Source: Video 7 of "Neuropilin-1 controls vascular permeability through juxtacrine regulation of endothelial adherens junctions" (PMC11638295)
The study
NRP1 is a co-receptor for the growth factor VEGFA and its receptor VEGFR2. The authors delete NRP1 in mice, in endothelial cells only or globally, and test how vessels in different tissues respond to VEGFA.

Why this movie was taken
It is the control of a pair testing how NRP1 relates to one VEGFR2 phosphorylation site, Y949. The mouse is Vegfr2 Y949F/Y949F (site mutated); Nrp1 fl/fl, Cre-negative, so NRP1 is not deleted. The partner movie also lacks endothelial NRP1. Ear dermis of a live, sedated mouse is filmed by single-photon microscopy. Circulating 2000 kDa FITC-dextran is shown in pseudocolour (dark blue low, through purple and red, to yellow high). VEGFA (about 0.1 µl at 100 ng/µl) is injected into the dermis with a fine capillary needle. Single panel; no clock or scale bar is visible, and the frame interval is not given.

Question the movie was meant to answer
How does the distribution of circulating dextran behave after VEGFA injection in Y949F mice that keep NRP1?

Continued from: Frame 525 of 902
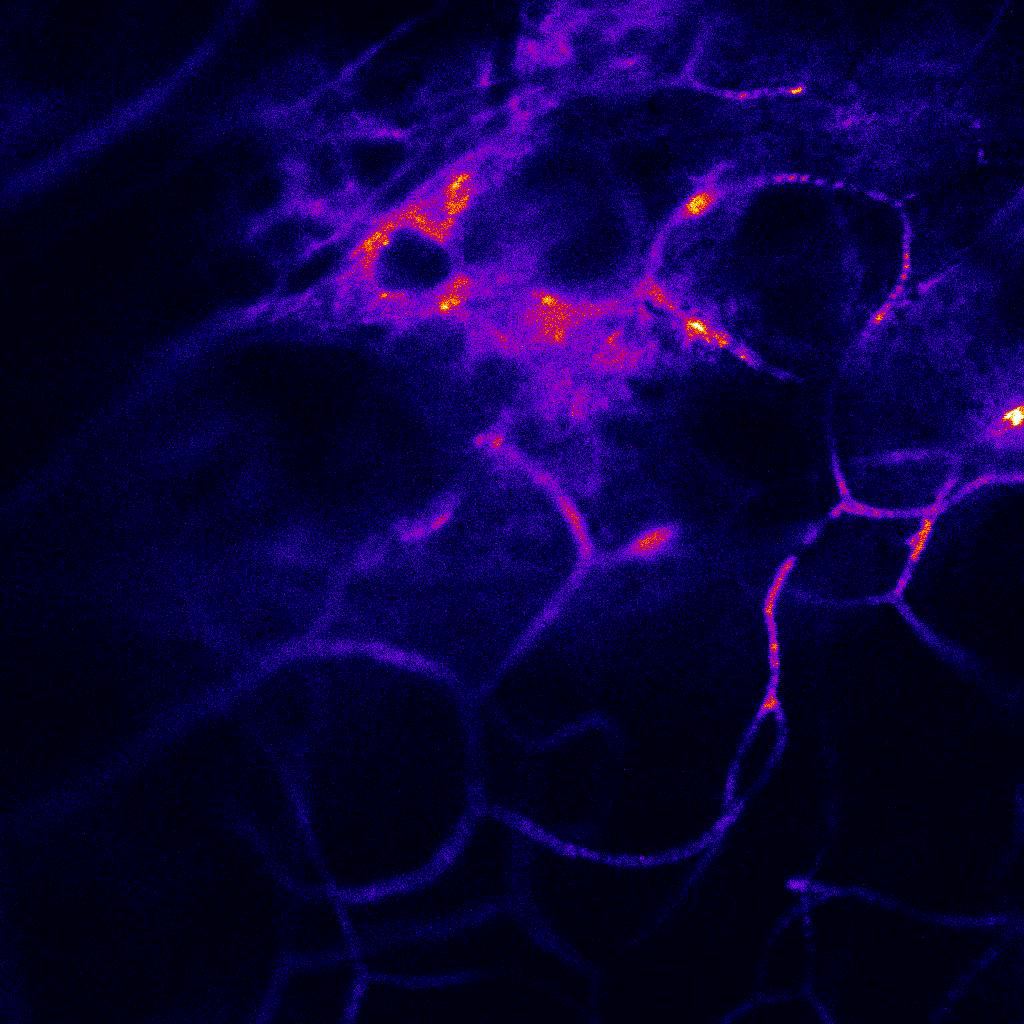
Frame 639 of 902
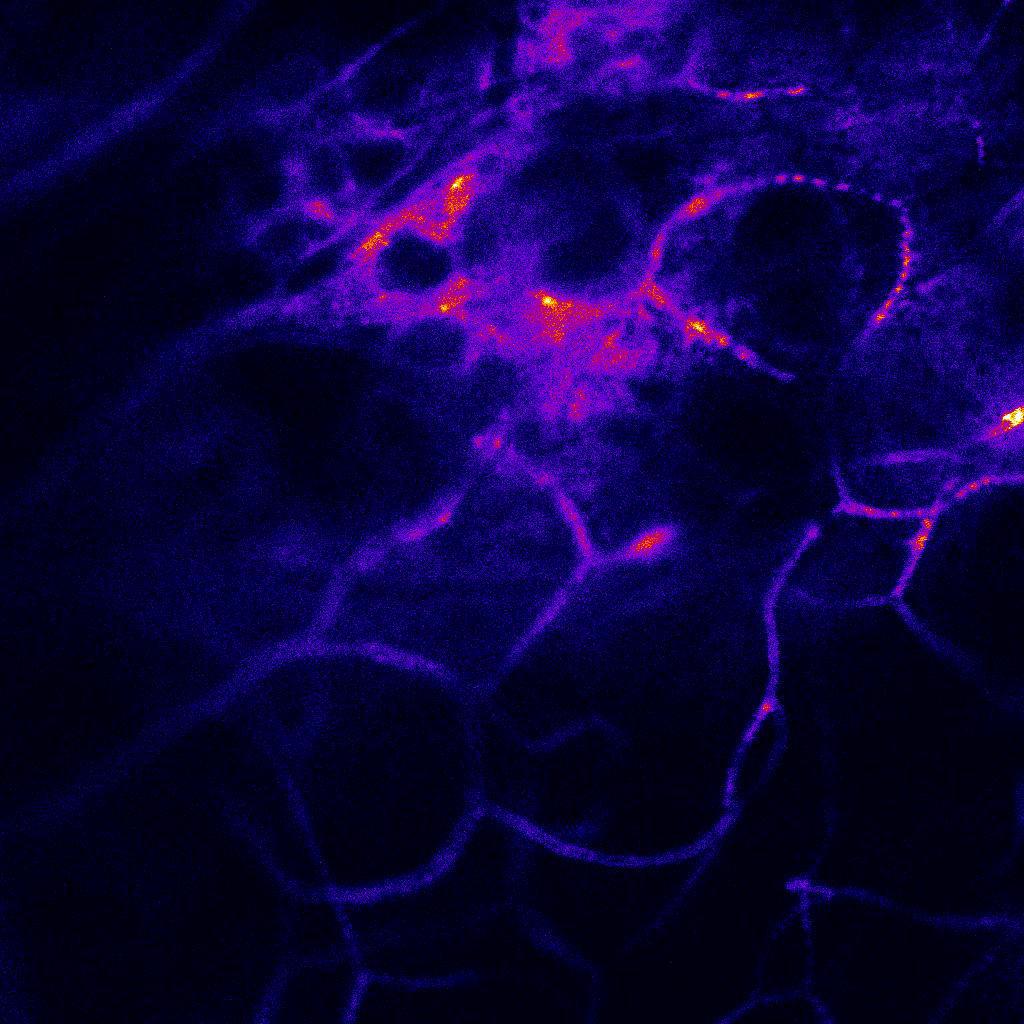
The leak from the Y949F vessels is winding down in most places but still builds around the upper stem. Haze there strengthens by roughly another third and thickens toward the upper right, whereas the large pools between the junction and the arch barely move or clear, consistent with collagen trapping this dextran. Hazy tissue grows only slightly, from about 38% to 42% of the field, and no clear new burst appears.

The focus on the arch's upper limb loses its bright core gradually and becomes a longer, weaker segment, while haze beside it persists. Plasma dispersing along the lumen would look like this, though slower entry of dextran is also possible. The fine haze between the arch's far limb and the still-bright right-margin focus is nearly level now, so escape there is slowing too. The focus left of the upper junction strengthens modestly.

Changing beads on the arch and in the right-hand capillaries suggest blood still passes, so the slowdown does not simply reflect stopped flow. Whether junctions are resealing remains unresolved.

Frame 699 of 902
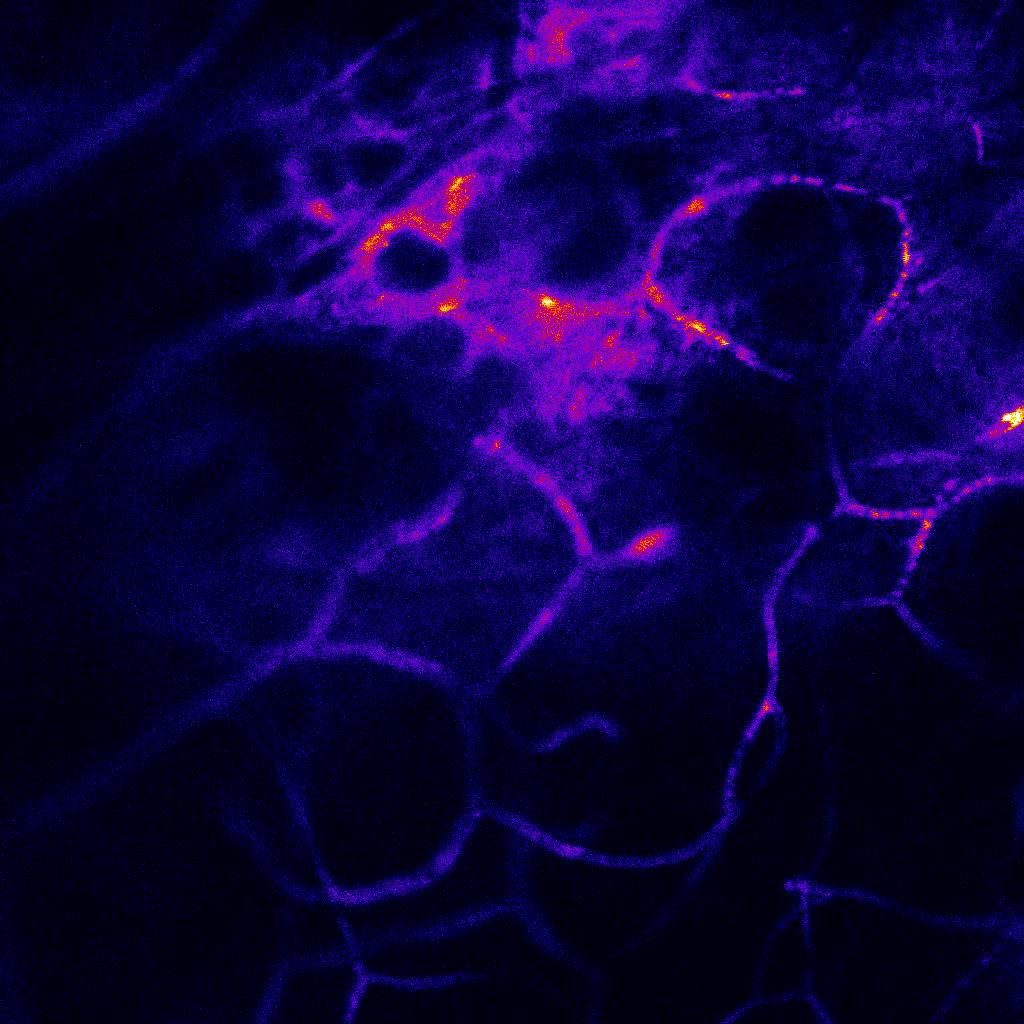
The leak is close to a standstill except around the upper stem, where haze still creeps up slowly: dextran already in the dermis is mostly being held there, and no convincing new site opens. The pools between the upper junction and the arch keep their outer limit. A few of their bright cores soften while the signal between them evens out slightly, which fits slow local spreading through collagen. The round structure still excludes dextran, and the right-margin focus stays bright.

Blood still reaches these vessels. The arch's lower limb fills brightly at frame 659 and the right-hand capillaries at about 669, and both return to beaded or patchy signal, as expected from passing plasma-rich stretches. Stopped flow therefore cannot explain the plateau, although lower driving pressure or partial junction closure could.

A short curved capillary beside the lower loop brightens abruptly between frames 689 and 699. It stays narrow without a halo, so plasma refilling or a small depth shift is likelier than leak. The compact central focus is nearly unchanged, as expected of a vessel bend.

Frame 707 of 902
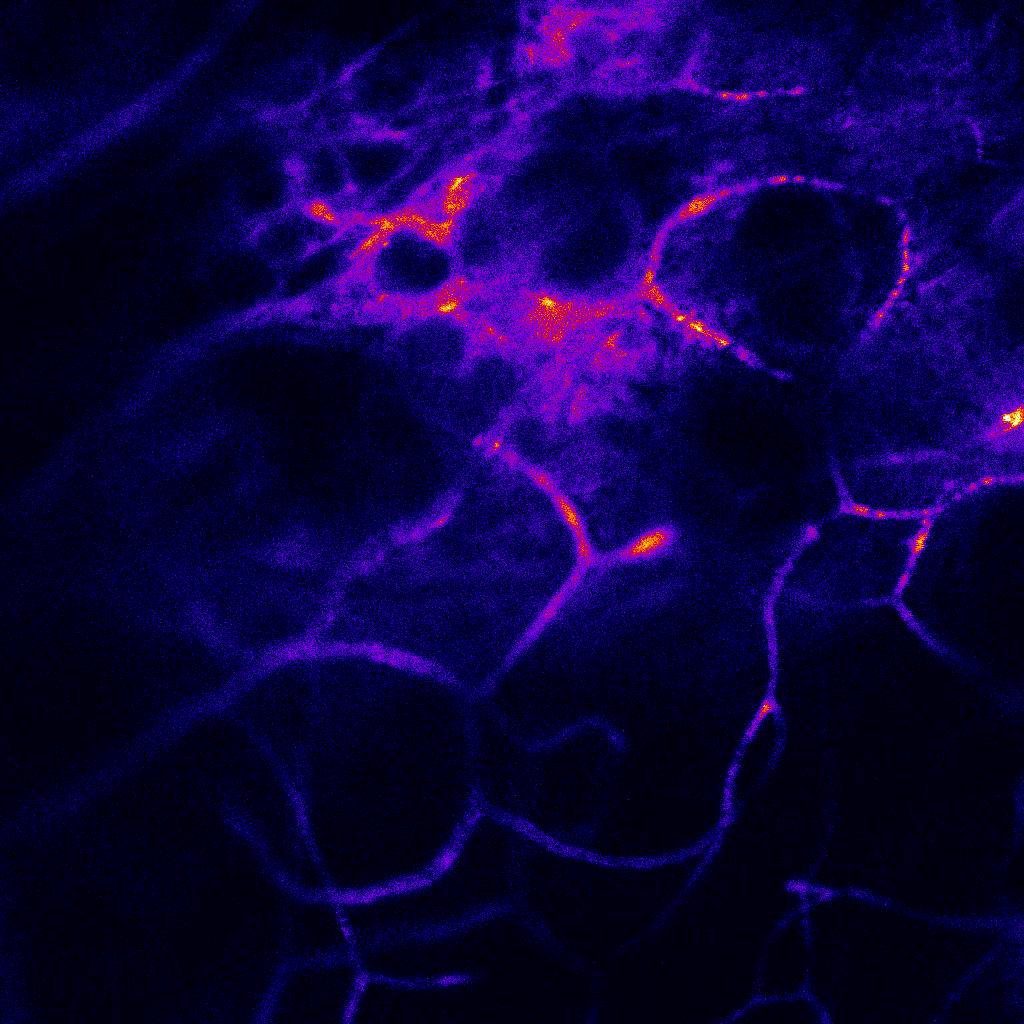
Leak has not visibly changed over this short interval, but brief swings of the focal plane give a depth check on which signal is really outside the vessels. As the plane moves one way at about frame 701 and the other at 705, capillaries swap in and out, while the haze between the upper junction and the arch persists. Dextran there therefore probably occupies some thickness of dermis, as expected of escaped tracer held among collagen, rather than blur from one vessel.

The compact central focus instead sharpens into a smooth, club-shaped end of its capillary and brightens and dims with it, which again fits a plasma-filled bend leaving the plane. The focus left of the upper junction joins it through a narrow bright strand, so some of its late brightening may have been lumen. The arch's upper limb becomes a smooth bright stretch of capillary at one depth and fades at the other, so its core is probably plasma in the lumen, although irregular haze remains beside it.

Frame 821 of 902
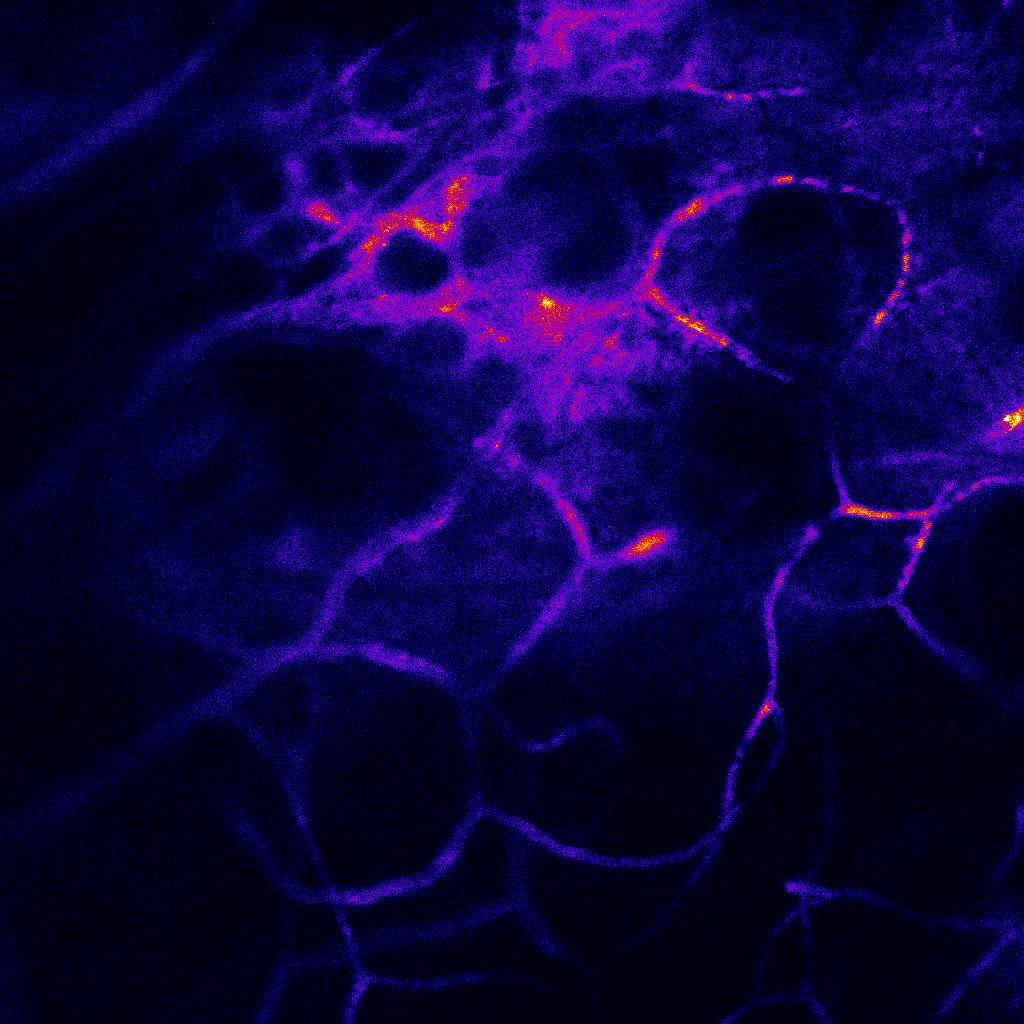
The leak remains at a plateau: the Y949F vessels open no convincing new site, and the dextran already outside stays trapped in the dermis. The pools between the upper junction and the arch keep their outer limit and still surround the dark round structure. Some of their bright cores, and those around the stem above, soften slightly, probably through slow local spreading in collagen or a small depth change. The right-margin focus persists without clear growth.

Blood still reaches the network. The arch carries shifting dashes of plasma separated by probable red cells, and a short right-hand capillary alternates between evenly bright and beaded.

The oblique venule-like vessel becomes continuous early and stays so, with a mottled lumen and no growing halo. A few deeper vessels below also become clearer, so a small depth shift is likelier than leak, though refilling could contribute.

Persistent haze shows that dextran escaped earlier, but not whether junctions are still open: slow ongoing leak and resealing would look much alike here.

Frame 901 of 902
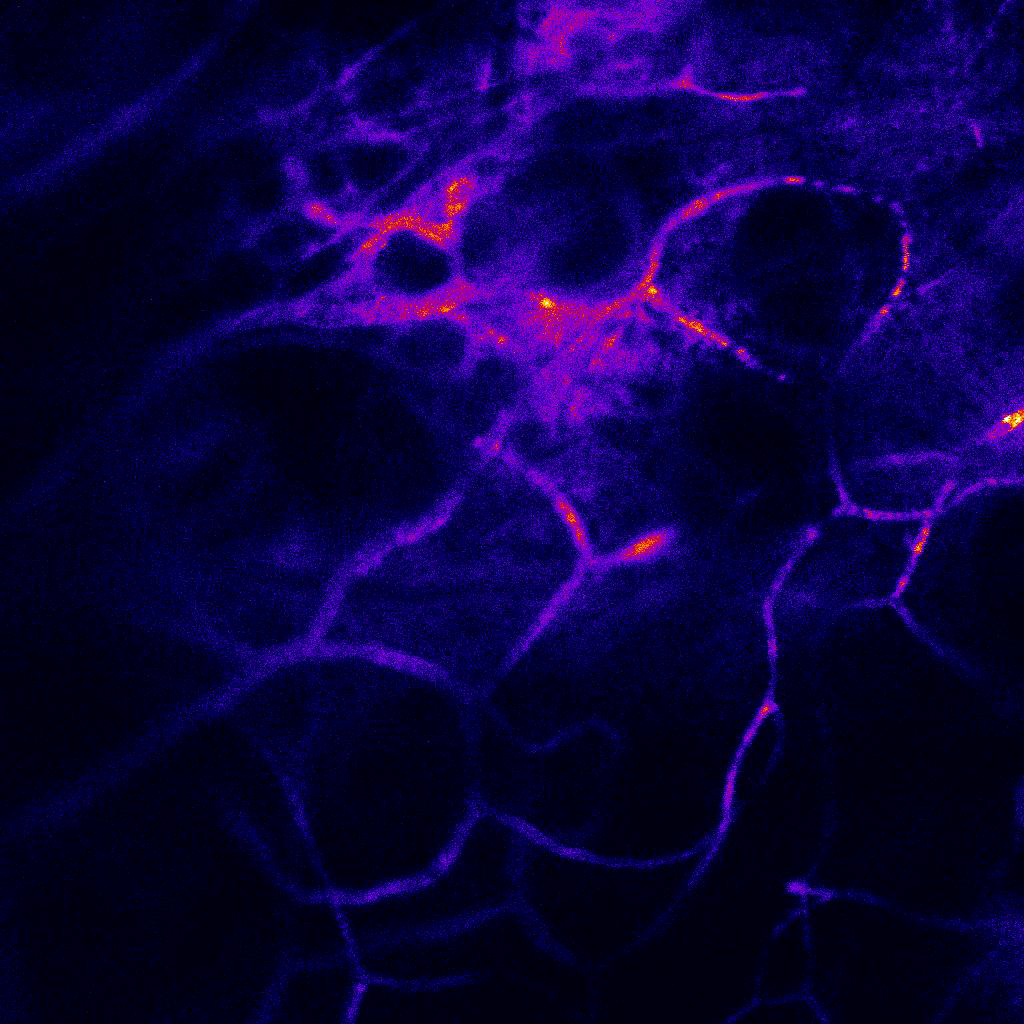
The Y949F vessels end the movie with their leak still at a plateau: dextran stays trapped in the dermis, and no new site opens. The pools between the upper junction and the arch keep their limit around the dark round structure. The haze around the upper stem and left of the junction fades by roughly a tenth, while the central capillary and the fine haze near the right margin hold steady. Slow dispersal through the tissue with little new entry would do this, though bleaching of dye that is not renewed by flow, or a small depth change, could too.

Blood is still being redistributed within the lumens. The short right-hand capillary dims between frames 875 and 888, while the long capillary below it fills more evenly and brightens past its fork, probably because plasma and red cells are dividing differently at branch points. The short curved capillary fades without leaving haze, supporting plasma refilling or a depth shift over leak.

Overall, Y949 phosphorylation is not strictly required for local leak after VEGFA when NRP1 is present, although injection injury is not excluded. Whether NRP1 supports this leak through other VEGFR2 sites needs the partner movie, and this dextran cannot show when, or whether, junctions resealed.

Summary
Endothelial junctions in these dermal vessels initially keep 2000 kDa dextran in the plasma, leaving sharp lumens and dark dermis (frame 1). From frame 39 the injected bolus probably displaces or compresses the tissue, darkening the centre first. The vessels return between frames 49 and 71, at a different depth after a jump at frames 65–67, so that dimming says nothing about barrier strength. The one-step brightening at frames 71–73 is probably a detector or illumination change.

Leak probably begins at a capillary crossing by frame 95 and is convincing around the upper venule-like junction by about frame 150. Hazy tissue grows from about 5% of the field at frame 111 to 13% at 199, 22% at 297, 32% at 411 and 42% at 639. Sites on the arch's lower limb and at the right margin start at about frame 185; the stem above the junction fills later, most steeply at frames 460–500. Many right-hand capillaries stay narrow and sharp. From about frame 640 the leak nearly plateaus, probably because collagen holds this huge tracer, and some pools later fade slightly. Shifting beads show that blood still passes. Resealing cannot be judged. The compact central focus was probably a plasma-filled bend.

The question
In this Y949F mouse with NRP1 intact, circulating dextran leaves selected vessels after VEGFA, accumulates in patches and remains in the dermis. Comparing frames 111, 199, 297, 411 and 525 shows the escape; frames 639–901 show the plateau. At frames 701–705 the haze persists through focal swings, which supports extravascular dextran. The movie answers clearly that leak occurs, so Y949 phosphorylation is not strictly required. That is notable because VEGFA did not significantly raise dye leak in Y949F skin in an earlier assay (PMC4814575). Needle injury is not excluded here, but in other work buffer injected the same way caused no leak (PMC6048163). One animal gives no measure of how far the mutation reduces leak, and NRP1's contribution needs several mice from both sides of the pair.

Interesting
First, leak is patchy and does not simply follow distance from the bolus. The capillaries closest to where the tissue first darkened hold, while the upper junction farther away leaks heavily. This could reflect vessel identity or junction composition; in other work capillaries expressing claudin-5 did not leak (PMC6048163). I am confident of the pattern, less sure that the dark centre marks the injection point. A tracer injected with VEGFA, followed by claudin-5 and VE-cadherin staining of the same field, would test this.

Second, sites open one after another rather than together: the crossing and junction first, the arch and right margin later, the upper stem last. VEGFA may spread slowly, or the late haze may partly be dextran travelling through tissue. The order is clear; its cause is a guess. In wild-type ear dermis this dextran escaped after about two minutes and stopped leaking from venules after about six (PMC6048163), so the missing frame interval would show whether Y949F vessels respond more slowly.

Third, dextran surrounds several round regions that stay dark, beside and to the left of the junction and inside the arch. Follicles or fat cells may channel leaked plasma between them. Exclusion is clear; identity is a guess. Lipid dye and collagen second-harmonic imaging would identify them, and smaller dextrans would test whether exclusion depends on size.

